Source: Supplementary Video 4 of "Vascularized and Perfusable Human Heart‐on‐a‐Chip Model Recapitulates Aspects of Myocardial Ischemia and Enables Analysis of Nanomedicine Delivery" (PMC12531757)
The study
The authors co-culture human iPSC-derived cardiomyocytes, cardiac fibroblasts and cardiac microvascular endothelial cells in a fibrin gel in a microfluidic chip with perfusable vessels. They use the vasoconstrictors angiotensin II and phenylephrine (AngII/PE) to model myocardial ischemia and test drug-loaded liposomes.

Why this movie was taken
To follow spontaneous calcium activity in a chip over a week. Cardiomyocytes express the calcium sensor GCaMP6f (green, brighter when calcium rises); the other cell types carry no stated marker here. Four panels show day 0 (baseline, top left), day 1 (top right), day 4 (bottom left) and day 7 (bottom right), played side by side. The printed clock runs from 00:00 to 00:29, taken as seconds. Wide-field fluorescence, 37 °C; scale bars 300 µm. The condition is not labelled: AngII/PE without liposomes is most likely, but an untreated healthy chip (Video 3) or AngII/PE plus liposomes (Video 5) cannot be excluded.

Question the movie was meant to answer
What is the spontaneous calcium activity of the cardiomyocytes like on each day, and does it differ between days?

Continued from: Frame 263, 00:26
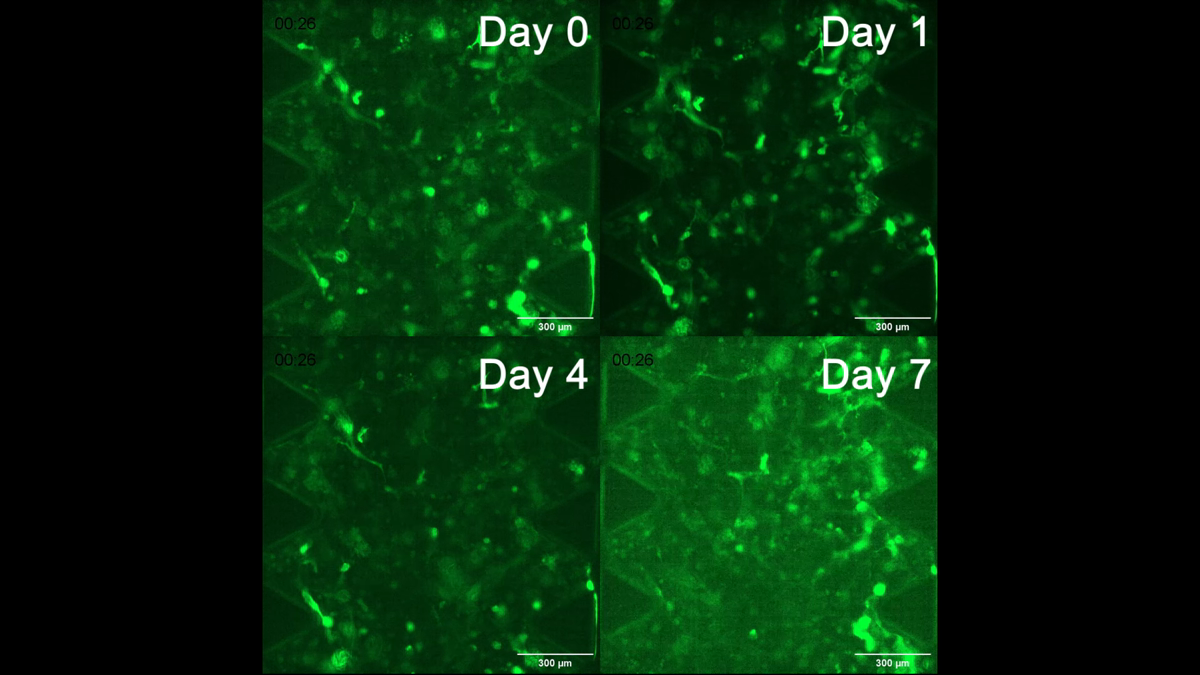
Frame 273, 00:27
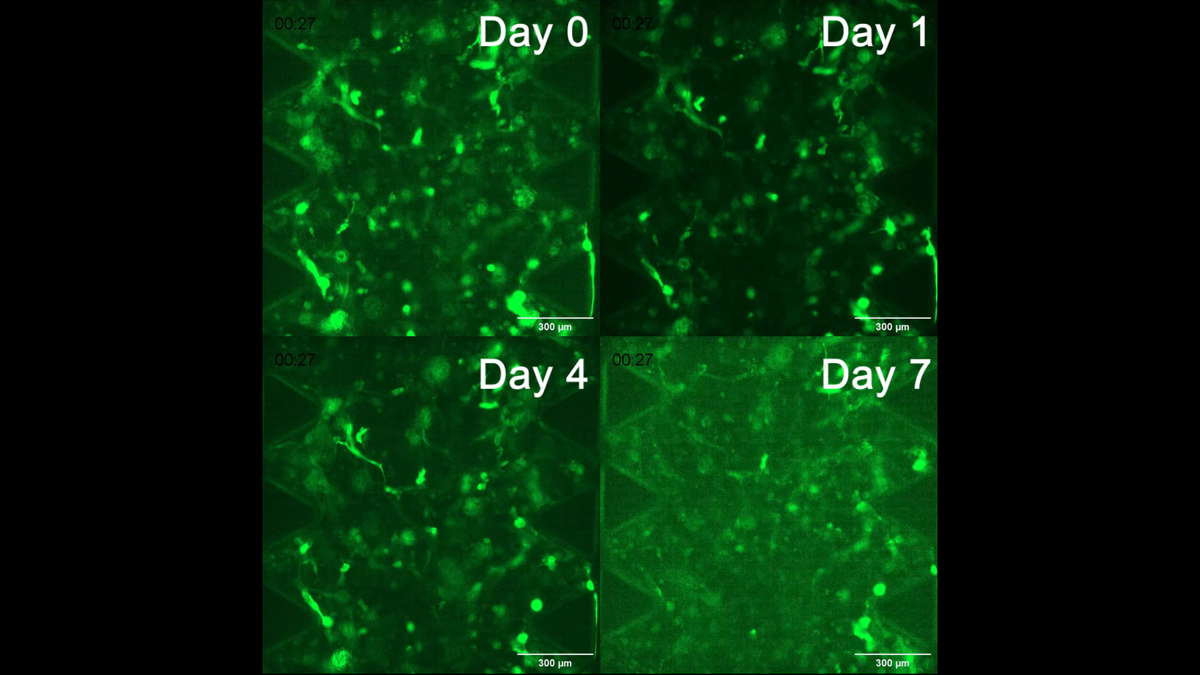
The day 4 network passes its bottleneck again and completes its sixth beat. The forked cell fills while the middle stays dim for roughly half a second; the round cell in the centre and the short middle cell then fire, followed within a few tenths of a second by the upper middle and right-post cells. This fifth stall at one border supports a weak link between the left group and the centre. The lower round right-hand cell flares about 0.7 seconds before the front, further ahead than last beat and after following the front earlier on, so it probably paces itself.

Day 0 also starts a beat after about 5.2 seconds, from the long cell and its lower left neighbours. The forked cell, the tail cell and the short middle cell rise within about a tenth of a second of one another, then the upper right cells. Day 0 therefore still shows no bottleneck at the tail. Its lower right cluster is still high.

Day 1 relaxes as its lower right cluster rises about 1.5 seconds behind the right-post chain, its longest lag so far. Day 7 clears calcium without recruiting the left.

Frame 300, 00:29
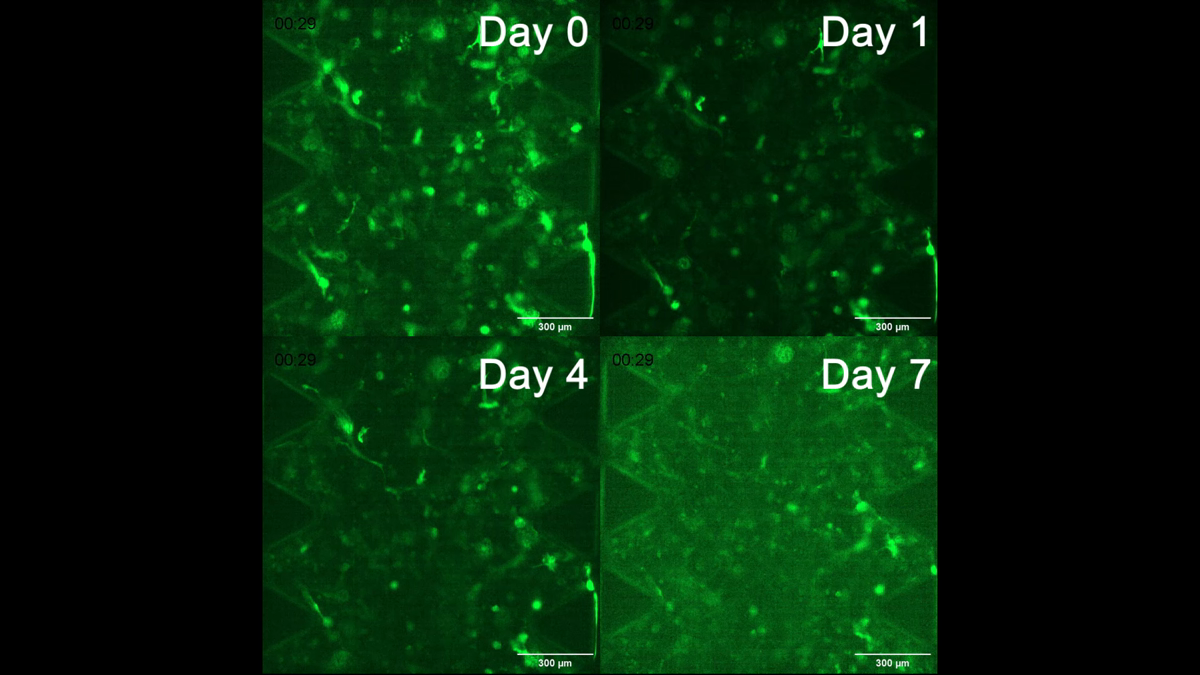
The day 7 network starts a fifth beat from the right, 5.6 seconds after the last: calcium jumps in the round and star-shaped cells beside the right post while the forked and long cells stay dim. The lone left-post cell fired more than two seconds earlier, further ahead than at 00:24, as an independent pacemaker would.

Day 0 completes its wave as the right-post chain fills within a few tenths of a second, then clears over more than a second while a far-right cell rises late. Day 1 rests apart from cells firing on their own. Day 4 relaxes, but its upper forked cell re-brightens alone, again about four seconds after its last firing.

Across the recording, each network beats slowly and steadily: every 5.3 seconds on day 0, 6.4 on day 1, 5.4 on day 4 and about 5.6 on day 7. The clearer change is in coordination. Every day 4 beat seen from its start stalls between left and centre. On day 7, after one left-sided beat, the left group neither starts nor joins another beat for over 27 seconds. Weakened coupling, with loss of pacing on the left, could explain this, but the unlabelled condition prevents attributing it to AngII/PE.

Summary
Cardiomyocytes in this human heart-on-a-chip beat spontaneously. GCaMP6f reports each beat as a calcium rise that takes about two seconds to fall halfway and three or more to clear. Waves cross about a millimetre in roughly a second, so the cells are probably joined electrically through gap junctions. That is far slower than the 5 cm/s or so reported for stem cell-derived cardiomyocyte cultures (PMC9031673), as expected of sparse cells.

On days 0 and 1, beats arose around the long cell by the lower left post, reached the forked cell, crossed at its tail and filled the right side in 0.8 to 0.9 seconds (day 0 at 00:01, 00:06, 00:12, 00:17, 00:22 and 00:27; day 1 at 00:06, 00:12, 00:18 and 00:25). Day 4 kept the origin, but all five beats seen from their start paused about half a second between the left group and the centre (00:05, 00:11, 00:16, 00:21, 00:27). Day 7 began with one left-to-right wave (00:01–00:02). Its next five beats started on the right (00:07, 00:13, 00:18, 00:24, 00:29); the four that could be followed did not recruit the left. Other cells, including the lower right cluster, kept their own rhythms on every day.

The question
The cardiomyocytes are active on every day. The networks beat regularly, every 5.3 seconds on day 0, 6.4 on day 1, 5.4 on day 4 and 5.6 on day 7, so the rate shows no steady trend. Coordination does change: days 0 and 1 show ordered waves from the lower left (00:06, 00:12), day 4 shows a stall in each beat (left high, middle dim at 00:21), and day 7 shows right-sided beats with a silent left (00:13, 00:24). That silence is real: the long and forked cells, which rose strongly in the first day 7 wave, then change by no more than about two per cent of it.

The movie answers partly. Four to six beats per day in one region of one chip cannot establish a trend, and unknown display scaling with clipped bright cells prevents comparing transient size between days. The unlabelled condition prevents attributing the change to AngII/PE. Two companion four-panel recordings, also unlabelled, do not show the same change: one keeps joint beats all week, the other has regions out of phase already on day 0.

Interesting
First, the route between left and right changes. On day 0 the cell beyond the forked cell's tail and the short middle cell fire within a tenth of a second of the forked cell. On day 4 that neighbour waits until a central round cell and the short middle cell have fired, so the tail crossing probably fails and the wave detours through the centre. Right-sided day 7 beats die at the same border. I am fairly sure of the order, less of the cause; too little current feeding too many cells could explain both, and such a mismatch can block one direction only (PMC4217357). Voltage imaging with pacing from each side, then connexin-43 staining, would test it.

Second, the left group on day 7 fires once and then neither starts nor joins a beat for over 27 seconds, while round and star-shaped cells beside the right post lead. Lost pacing on the left, a faster site on the right, or input from outside the view are all possible. Longer, wider recordings and local silencing of the right-sided cells would separate these.

Third, many cells are independent pacemakers. The lower right cluster fires every 5.75 seconds on day 0 and 5.3 on day 7, so its lag behind the wave drifts from 1.6 to 3.5 seconds and from 2.2 to 0.9. The upper forked cell on days 0 and 4 and the lone left-post cell on day 7 fire about every four seconds, the speckled right-post cell on day 0 every three. Such drift argues against delayed recruitment or entrainment, and it is present at baseline. Gap-junction block should leave these rhythms unchanged.

